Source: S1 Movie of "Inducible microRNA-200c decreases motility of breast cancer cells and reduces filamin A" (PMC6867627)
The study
The authors made human MDA-MB-231 breast cancer cells, which normally lack miR-200c, carrying a doxycycline-inducible construct for either miR-200c (TRIPZ-200c) or a scrambled control (TRIPZ-Ctrl), and test what miR-200c does to cell motility and shape.

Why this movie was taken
It is a sample from the 1D migration assay. Single cells sit on fibronectin-coated rings (diameter 150 µm) surrounded by PEG-passivated surface; only rings holding one cell are evaluated. Left: one TRIPZ-Ctrl cell. Right: one TRIPZ-200c cell, described as induced; in the assay, motility is measured 48 h after 5 µg/ml doxycycline. Time-lapse phase contrast; white circles mark the ring edges. A blue signal is overlaid on each cell; the available text does not say what it reports. The printed clock runs from 00:00 to 28:50 h, about 10 min per frame. The scale bar is unlabelled, probably 20 µm as in the related figure.

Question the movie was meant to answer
How does each cell move along its ring over time, and does movement differ between the control and miR-200c cells?

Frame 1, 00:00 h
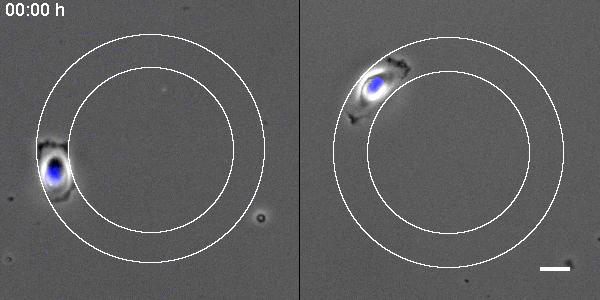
Each ring holds one MDA-MB-231 cell, a mesenchymal-like breast cancer cell that crawls by pushing out an actin-driven lamellipodium, gripping fibronectin through integrins, and pulling its body and rear forward with actomyosin contraction. PEG gives integrins almost nothing to hold, so the closed fibronectin track leaves the cell three basic choices: go clockwise, go counterclockwise, or stall. The choice depends on whether one end stays the front. In other work, miR-200c represses ZEB1/2 and several regulators of the cytoskeleton and adhesion; the experiment asks whether restoring it changes how far and how persistently a cell moves.

Both cells are already attached, spread and aligned with their tracks, and the ring interior is free of cells, as the passivation intends. The control cell spans the track width, with a broad, phase-dark ruffled margin at its clockwise end and a thinner one at the other; this suggests a clockwise front, though one frame cannot show direction. The miR-200c cell is stretched along its ring with dark margins at both ends, the clockwise one broader, so its polarity is less certain. In each, the overlaid signal sits in the thick, phase-bright cell body, probably marking the nucleus. One cell per condition can illustrate a difference but not establish it.

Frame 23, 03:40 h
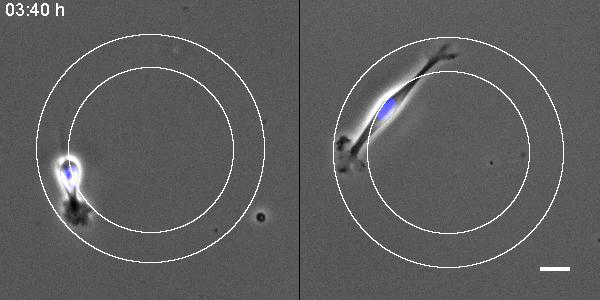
The control cell flips its front back and forth without settling on one, while the miR-200c cell is stretched in a tug-of-war between two competing fronts. The control cell first follows its clockwise lamellipodium, carrying its body about 28 µm that way by 01:50 while its other end is repeatedly drawn in and re-extended. By 02:30 a broad counterclockwise front leads, the body is back near its start, and the former front has thinned to a bulb-tipped tail. That tail does not let go: by 02:50 it has spread again, and by 03:20 the counterclockwise end has been drawn in and the body has moved clockwise once more. Twenty minutes later the clockwise arm has detached and the body rounds up behind a counterclockwise front, as expected if actomyosin pulls the rear free of its adhesions. Rac-driven protrusion probably restarts at each losing end.

The miR-200c cell roughly doubles in length, to about 110 µm, with spread, ruffling tips at both ends and its middle pulled straight across the non-adhesive interior, like a taut cable held at two anchors. Its counterclockwise end is partly drawn in at 01:30 but re-spreads within 10 minutes. The signal-bearing region stays midway. Neither cell has gained much ground along its ring, so this interval shows different shapes and front dynamics, not yet a difference in net migration.

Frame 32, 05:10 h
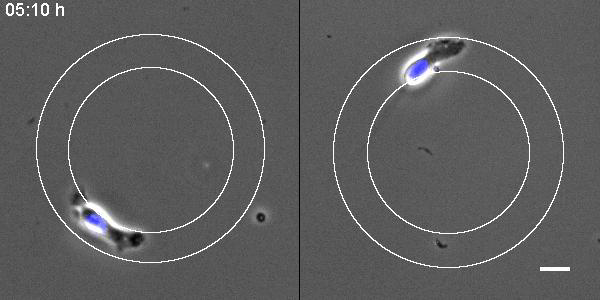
Both cells break a two-front tug-of-war by releasing one end, then jump toward the end that holds. The control cell's counterclockwise front does not settle its direction: by 04:00 the cell has pushed out a clockwise lamellipodium again and stretched to about 80-90 µm, its body cutting across the inner edge. That end narrows by 04:40 while the counterclockwise tip advances; by 05:00 the rear has let go and the body has moved roughly 35 µm counterclockwise in 20 min. By 05:10 a small protrusion reappears behind it.

The miR-200c cell first drifts about 15 µm toward its broad counterclockwise foot by 04:30, so the end that seems to be winning is the one that then loses. The foot is still spread at 04:50, a pointed tail at 05:00 and gone by 05:10, when the body sits rounded, over 30 µm farther clockwise, behind a broad lamellipodium. Such quick failure followed by recoil suggests adhesions that give way under stored elastic and actomyosin tension.

The stretched, two-fronted state is therefore not peculiar to the miR-200c cell, and the two net displacements here are similar.

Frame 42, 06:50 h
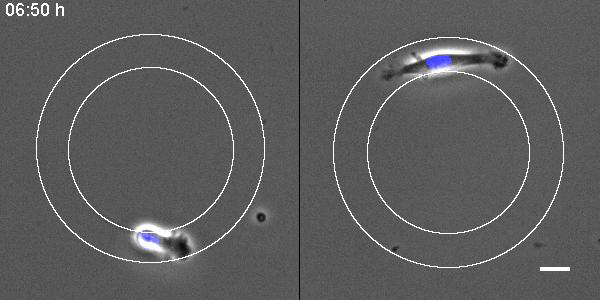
Releasing one end does not commit either cell to a direction: both rebuild a competing front within minutes, and only the control cell resolves the contest again. Its small trailing protrusion of 05:10 grows into a clockwise arm, stretching the cell to about 100 µm by 06:00, while the opposite end thins to a point, then spreads again. The clockwise arm lets go by 06:10 and the body recoils about 15 µm counterclockwise, but a new arm is out by 06:20 and long by 06:30. It too releases by 06:40; by 06:50 the body is rounded behind a counterclockwise lamellipodium, about 30 µm farther on in 20 min. Contractile tension probably overcame the weaker adhesions twice.

The miR-200c cell flips polarity while compact: its lamellipodium is counterclockwise at 05:40, carrying the rounded body about 20 µm back by 05:50, and clockwise again by 06:00, so reversal does not require a long stretched phase. It then elongates to about 85 µm between two spread tips.

Net body shifts are roughly 40 µm for the control and 15 µm for miR-200c, but this gap partly reflects catching the latter before release.

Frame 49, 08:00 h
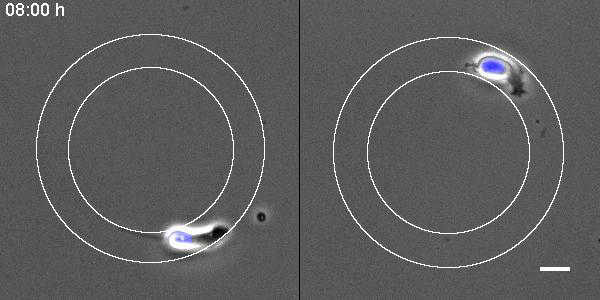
The control cell keeps swapping its front, while the miR-200c cell commits to one end and resolves the contest left open at 06:50. The control cell regrows a clockwise arm within 10 minutes and stretches to about 80 µm. By 07:20 it has recoiled behind a counterclockwise lamellipodium, by 07:40 its front is clockwise, and at 07:50 counterclockwise again. Its body gains about 20 µm by 07:30, gives nearly all of it back under the clockwise front, and regains it only in the last 10 minutes. The fine strand trailing it at 08:00 is probably a retraction fibre, left where rear adhesions held. Such fast switching suggests that neither end suppresses protrusion at the other for long.

The miR-200c cell moves its body steadily clockwise, about 20 µm in an hour, as its tail lengthens and thins. By 08:00 the tail has recoiled and the body has jumped nearly 20 µm more. A long, two-ended shape can therefore hide slow, polarised traction. Here the miR-200c cell travels farther, so the displacement ranking of the last interval reverses.

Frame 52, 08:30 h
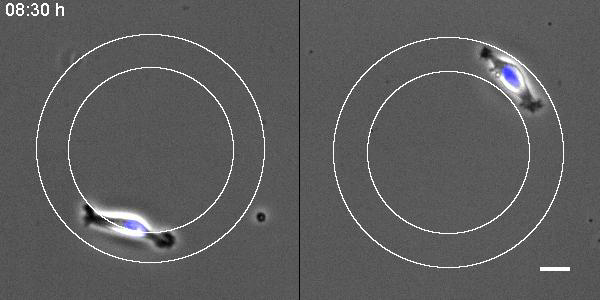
The control cell completes a full reversal within 20 minutes, while the miR-200c cell advances a little and then stalls between two fronts. By 08:10 the control cell throws a broad lamellipodium about 30 µm clockwise, and its former counterclockwise front thins to a point. Ten minutes later that end has let go, and the body has jumped about 25 µm clockwise, leaving what is probably a retraction fibre. By 08:30 a rounded, ruffled protrusion has grown back behind it.

In both cases the new front emerges from the just-retracted rear, near the fibre. Residual adhesions may guide re-spreading there, and tension release may let Rac-driven protrusion restart; the movie cannot separate these.

The miR-200c cell moves its body about 15 µm clockwise, mostly in the first 10 minutes, while a counterclockwise protrusion forms and persists as a second spread tip. Its commitment noted at 08:00 was therefore brief: the rear re-protrudes in this cell too, but with less extension and no reversal so far.

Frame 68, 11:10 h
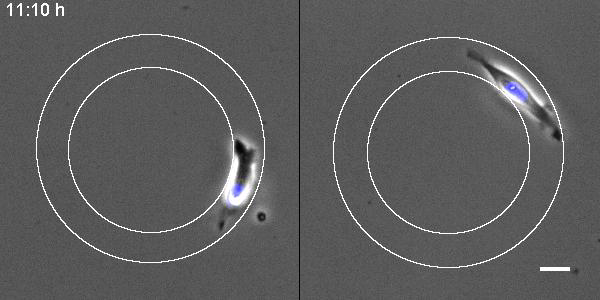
The control cell turns its two-front contests into net travel, while the miR-200c cell mostly stretches in place. The control body moves about 40 µm counterclockwise by 09:00, then a long clockwise arm draws it back nearly 20 µm by 09:20. The counterclockwise front regrows, stretching the cell to about 90 µm at 09:50, and the rear thins to a strand as the body advances. That strand thickens at 10:40, probably re-spreading from remaining adhesions, and the body stalls. By 11:10 most of the rear has detached and the body has jumped about 30 µm. Net gain is roughly 85 µm, so frequent reversals need not prevent a directional bias.

The miR-200c cell lengthens from about 50 to 85 µm because its clockwise tip advances while its counterclockwise end stays anchored. Its body slips back slightly, then creeps clockwise, gaining about 10 µm overall. Limited rear release seems to restrain it here; stronger adhesion or weaker contractility could explain that. The now-tapered rear leaves a later jump possible, so this gap may be temporary.

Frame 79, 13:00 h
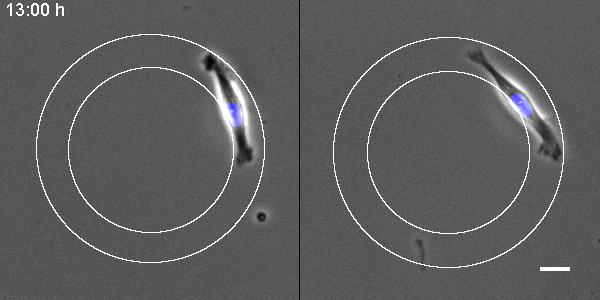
The control cell makes its longest uninterrupted run so far, because its rear stays quiet behind one dominant front. Its body travels about 60 µm counterclockwise by 12:40, nearly half of that between 11:30 and 11:50. The lamellipodium spreads across the track and divides into two lobes by 12:00, then one process persists. The rounded, phase-bright body follows closely, trailing only a faint strand, as expected if contractility keeps pace with protrusion. A dark protrusion appears along that strand by 12:40 and becomes a ruffled arm by 13:00. The body slips back about 7 µm, probably under its pull, leaving a net gain near 50 µm and a new two-front contest.

The miR-200c cell remains stretched at about 85-90 µm, its body creeping roughly 10 µm clockwise. Its tapered counterclockwise end re-spreads by 11:30 instead of detaching, so the jump I thought possible has not come. The clockwise tip narrows by 11:50, then spreads and advances. Renewed adhesion at the rear probably maintains this stalemate.

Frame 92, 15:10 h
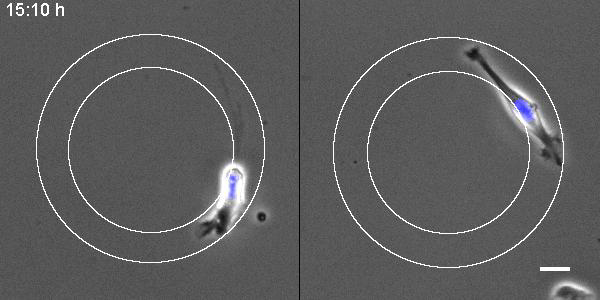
The control cell breaks its new two-front contest only after two failed reversals, then runs clockwise and gives back nearly all the ground gained in its previous run. By 13:20 the counterclockwise end is largely drawn in, leaving a faint strand, yet by 13:30 that end has spread again and the clockwise arm has collapsed. The arm regrows by 13:50, stretching the cell to about 75-80 µm at 14:00, and collapses again by 14:10. At 14:30 a broad clockwise lamellipodium faces a tapering rear, which lets go by 14:40. The rear spreads once more at 14:50, but the front holds and that bid is gone by 15:00. The body moves about 60 µm in the last 40 minutes, two-thirds of it after 14:50, ending rounded behind a ruffled front with probable retraction fibres behind it. The net shift is about 50 µm clockwise, which weakens the counterclockwise bias suggested at 11:10.

The miR-200c cell stays roughly 90-95 µm long, its body creeping only about 4 µm. Its counterclockwise tip barely moves, while its clockwise end keeps remodelling into split processes. Actin is therefore probably still active there; what is missing is rear release, through firm adhesion, weak contractility or both.

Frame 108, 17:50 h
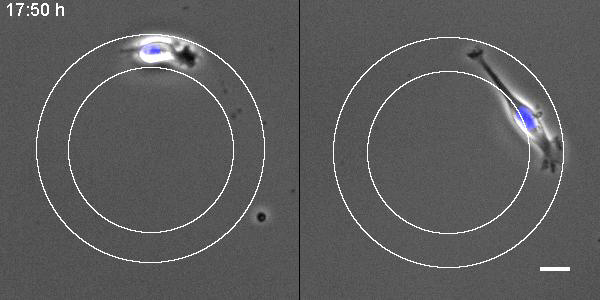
The control cell becomes strongly persistent, travelling clockwise around about two-thirds of its ring, while the miR-200c cell remains anchored at both ends. The control body covers roughly 270 µm, far exceeding its earlier runs, so the counterclockwise bias suggested at 11:10 does not hold. It moves about 90 µm by 15:40, then only about 10 µm by 16:00, when its front is forked and a small protrusion appears behind it. By 16:30 that protrusion is gone and the cell is running again, slowing after 17:00. For most of the run it stays compact and the rear keeps up. Probably one Rac-driven front now dominates while rear contractility suppresses rival protrusions. Its old trail, still fine strands at 16:00, is a few dots by 16:10, probably retraction-fibre remnants.

The miR-200c cell stays about 95-100 µm long, and its body creeps only about 5 µm clockwise. Its clockwise end reshapes into finger-like processes while the other tip holds, again pointing to failed rear release rather than absent protrusion. The contrast in net travel is now large, but still between single cells.

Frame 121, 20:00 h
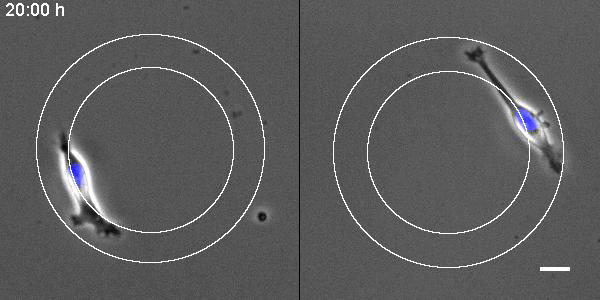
The control cell ends its clockwise run by turning its rear into a new front, while the miR-200c cell stays anchored. After about 10 µm more of clockwise travel, the short strand behind the body has become a broad counterclockwise lamellipodium by 18:10, and the old front has narrowed to a small knob. The knob lets go by 18:20 and the body moves about 30 µm counterclockwise by 18:30. The old front does not stay quiet: a knob regrows there at 18:30, shrinks to a stub by 18:50, then re-extends until the cell spans about 80 µm at 19:00 and releases again by 19:20, leaving the cell compact. Net travel is roughly 120 µm, so the persistence seen at 17:50 belonged to one run, not to a fixed direction. Probably the old front's dominance faded and Rac-driven protrusion restarted at the rear; later bids by the old end fail against the new front. By 20:00 the front has forked and a short process trails, so another contest is possible.

The miR-200c body shifts only 1-2 µm. Its clockwise fingers regroup into one tapered tip while the opposite foot holds, showing protrusive remodelling without traction winning at either end.

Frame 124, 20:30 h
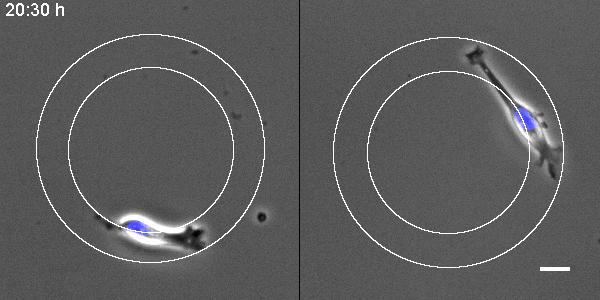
The control cell settles the contest that seemed possible at 20:00 without reversing. It runs counterclockwise at a nearly even pace, its body covering about 55 µm in 30 minutes, roughly 20 µm per frame. The inner lobe of its forked front becomes the leading lamellipodium, while the outer lobe stays fixed on the fibronectin. The body passes that lobe, which is the trailing process by 20:20 and mostly drawn in by 20:30. The original rear process thins to a strand by 20:10 and then lets go. A losing front lobe can thus become a rear anchor, probably because its adhesions outlast its protrusion. Front advance and rear release stay matched, as expected if contractility breaks old adhesions before they can hold the cell back.

The miR-200c body does not measurably move. Its clockwise tip splits again into small processes and the opposite foot holds, so the protrusive activity still yields no net traction.

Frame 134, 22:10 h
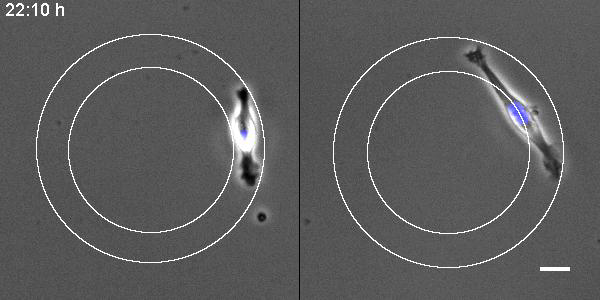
The control cell carries its counterclockwise run on for about 110 µm more, then starts another two-front contest. Its body covers roughly 40 µm by 20:50 but slows to about 7 µm over the next 10 minutes, as a small foot behind it becomes an anchored tail. That tail is stretched thin by 21:20, and by 21:50 it is gone apart from two probable retraction fibres. The body meanwhile leaps nearly 25 µm, the fastest step here, behind a lamellipodium spanning the track. Rear grip thus seems to slow the cell and store tension, which release turns into speed. By 22:10 a ruffled clockwise protrusion fills the fibre site, the opposite front has narrowed, and the body slips back about 4 µm, again re-protruding from a freshly released rear.

The miR-200c body drifts about 6 µm counterclockwise, reversing its earlier slow creep, while both feet hold. Its clockwise fingers consolidate into one arm with a spread tip. The force balance has probably shifted slightly, without rear release.

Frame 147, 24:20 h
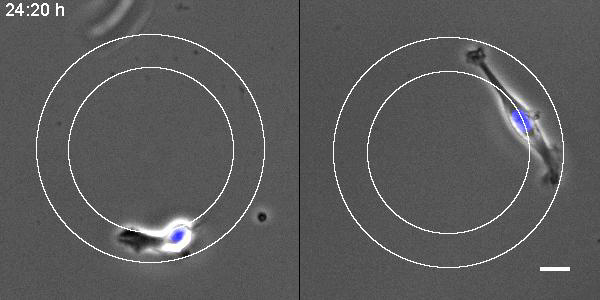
The control cell reverses twice, and its second turn becomes a clockwise run because a renewed rear protrusion fails to hold. At 22:30 it is stretched between a forked counterclockwise front and a thinning clockwise arm. By 22:50 that arm has let go and the body has moved about 18 µm counterclockwise. Yet by 23:20 a clockwise lamellipodium leads again, with probable retraction fibre trailing. A rounded knob grows behind the body by 23:40 while the front shrinks, but by 24:00 the knob is a thin tail and the front is broad again. The tail then releases, and the body advances about 45 µm in the last 20 minutes. Re-protrusion at a released rear therefore need not cause reversal; probably the renewed Rac-driven front and contractility overcame it. Net travel is about 85 µm.

The miR-200c body creeps roughly 5 µm clockwise, nearly undoing its last drift. Its clockwise tip keeps remodelling while both feet hold, so the stalemate persists.

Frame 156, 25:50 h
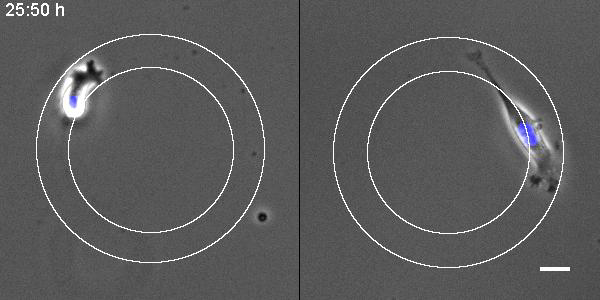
The control cell sustains its clockwise run for about 140 µm more, again overpowering a rear protrusion. Its body moves roughly 35 µm by 24:40, but a broad foot has re-formed behind it and still grips the fibronectin. Over the next 20 minutes the front spreads and forks, the cell stretches to about 80 µm, and the body slows to about 9 µm per frame. The foot then narrows to a tail. As it shortens to a thin strand, the body roughly doubles its speed, ending compact behind a lobed lamellipodium at 25:50. This supports rear grip as a brake on speed, probably overcome here by traction from one dominant front plus actomyosin contraction.

The miR-200c cell begins to polarise. Its body, stationary until 25:00, then creeps about 10 µm clockwise as that end broadens into a lamella. The counterclockwise arm thins and its foot fades, but still holds. Clockwise traction is probably gaining, though a similar taper at 11:10 re-spread.

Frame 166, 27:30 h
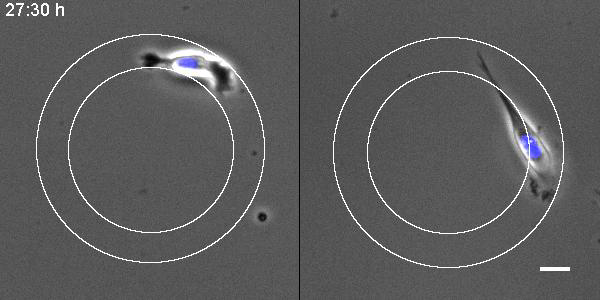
The control cell overcomes another bid by its rear to take over, then recovers from a collapse of its own front, and carries its clockwise run on for about 85-90 µm, though another contest is open. By 26:10 the rear has spread into a broad foot and the front has narrowed. At 26:20 both ends are forked and the body stalls. The foot then gives way to a thin strand as the body moves about 30 µm in 20 minutes behind a widening lamellipodium. At 27:10 the front shrinks to a knob, yet the trailing strand is thin and does not take over; by 27:30 the front has spread again, while the rear strand regrows a rounded foot. A weakened front can therefore recover instead of ceding polarity, probably because no rival Rac-driven front has matured at the rear by then.

The miR-200c body shifts about 8 µm clockwise by 26:40, slips back by 27:20 and regains that ground by 27:30. Its clockwise lamella narrows and splits again, so the polarisation begun at 25:50 has stalled. The opposite foot has only now tapered to a point, still in place, so release remains possible but unseen.

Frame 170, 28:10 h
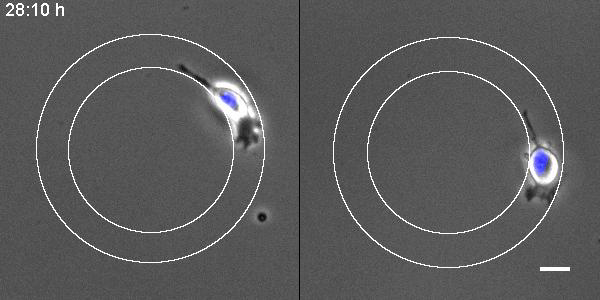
The miR-200c cell finally releases its long-held counterclockwise foot, ending a stalemate of about 19 hours. The tapered arm fades to a probable retraction fibre at its old anchor by 27:40, then shortens to a stub by 28:00; a thin tail is slightly longer again at 28:10. The cell thus collapses from about 105 to 60 µm, tail included, and its body rounds up. Rear adhesions probably failed under contractile tension, so the block was not permanent. Yet the body gains only about 12 µm clockwise, slowing as the front shrinks at 28:00 before re-spreading. Release therefore brings mainly shortening, with little travel so far. Early mitotic rounding is possible, but both a front and a tail persist.

The control cell's rear foot again fails to take over, becoming a tail by 27:40. Its body keeps moving but slows, from about 9 to 4 µm per 10 minutes by 28:00, while the tail still grips; once the clockwise lamellipodium has broadened, it advances about 18 µm in 10 minutes as the tail slips forward. Net travel is about 35 µm.

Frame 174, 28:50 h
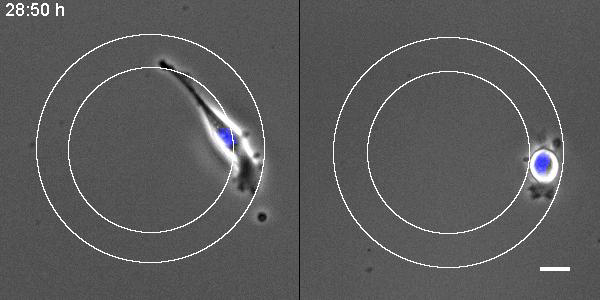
The miR-200c cell, now free of its long tail, still does not travel: its protrusion switches ends instead of settling on one. The tail is gone by 28:30 as the clockwise front shrinks. A counterclockwise protrusion dominates at 28:40, but by 28:50 it has mostly withdrawn and the clockwise side has spread again. The rounded body ends within about 2 µm of its start, probably because no Rac-driven front lasts long enough to build traction. A held rear was therefore perhaps not its only limit, though 40 minutes is a short test. Continued protrusion argues against mitotic rounding without excluding it.

The control cell re-enters a tug-of-war. Its rear extends about 10 µm by 28:20, then holds while the front advances, stretching it from about 70 to 105 µm. The body, pulled across the inner edge, gains about 25 µm clockwise at only 5-7 µm per 10 minutes, about a third of its pace just before 28:10, consistent with rear grip as a brake.

Over the movie, the control cell combines reversals with long runs, while the miR-200c cell protrudes but seldom travels far; one cell each cannot establish cause.

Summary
A cell on a ring moves when one actin-driven front outlasts its rival and the rear comes free of fibronectin, probably with help from contractility. Through 08:00 both cells alternated between two-fronted contests and sudden releases and ended about 75-110 µm from their starts, in opposite directions; the control body shuttled over roughly twice the path. They then diverged. The control cell kept resolving its contests: it advanced counterclockwise to 12:40, ran more than 330 µm clockwise between 14:30 and 18:10, went back about 300 µm by 21:50, and from about 23:00 ran clockwise almost one full lap. Net shifts between note times sum to about 1.2 mm and its frame-by-frame path to about 1.7-1.8 mm, although it was in almost the same place at 08:00 and 24:20.

From 08:10 the miR-200c cell kept a counterclockwise foot on the fibronectin while its clockwise end remodelled. Its body crept only about 30 µm from 08:30 to 17:50, almost none by 24:20, and about 20 µm more by 27:30. The foot released around 27:40, and the cell rounded up and gained about 12 µm. Its front then switched ends without further travel. Its net shifts sum to about 0.2 mm, its frame-by-frame path to about 0.4 mm.

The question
Partly answered. For these two cells, movement clearly differs: the control cell makes long runs separated by reversals, while the miR-200c cell stays anchored for most of the movie. At 17:50 and 24:20 the miR-200c foot and body are almost unmoved while the control crosses much of its ring. In the first eight hours net displacements are similar, and at 28:50 the control cell adopts the same stretched form, so the shape is shared and its duration differs. One cell per condition cannot show that miR-200c is the cause. In other work, MDA-MB-231 cells on narrow lanes switch spontaneously between moving states and spread states with steady or oscillating ends [PMC11062138], so a long spread phase could arise without miR-200c. A test needs many rings, uninduced TRIPZ-200c cells and doxycycline-treated controls.

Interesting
1. The miR-200c cell's rear foot held for about 19 hours while its other end kept protruding. This suggests stable adhesions, weak contractility or both, rather than lost protrusion. In a related ring assay, rest states of another breast cancer line, MDA-MB-436, had a persistence time of about 6.5 h [PMC4886529], so this phase is long, though not impossible by chance. I am confident of the anchoring, but not of its cause. Paxillin turnover imaging, traction force microscopy and mild Rho activation would separate these.

2. New fronts repeatedly arise at a just-released rear, especially in the control cell (08:10-08:30, 22:10), but many fail (14:50, 24:00, 26:30). Residual adhesions or a drop in tension could restart protrusion there; in other work, long-lasting rear protrusions make reversal more likely [PMC11062138]. The pattern is fairly sure and the mechanism is not. Laser-cutting a tail while imaging a Rac sensor, with the retraction fibres left or removed, would test both.

3. The control cell's trail changes from fine strands to dots between 16:00 and 16:10. They could be retraction-fibre remnants or migrasomes, and might influence later passes; debris is possible, so confidence is low. Membrane and TSPAN4 labelling, plus tracking speed over marked and fresh track, would test this.

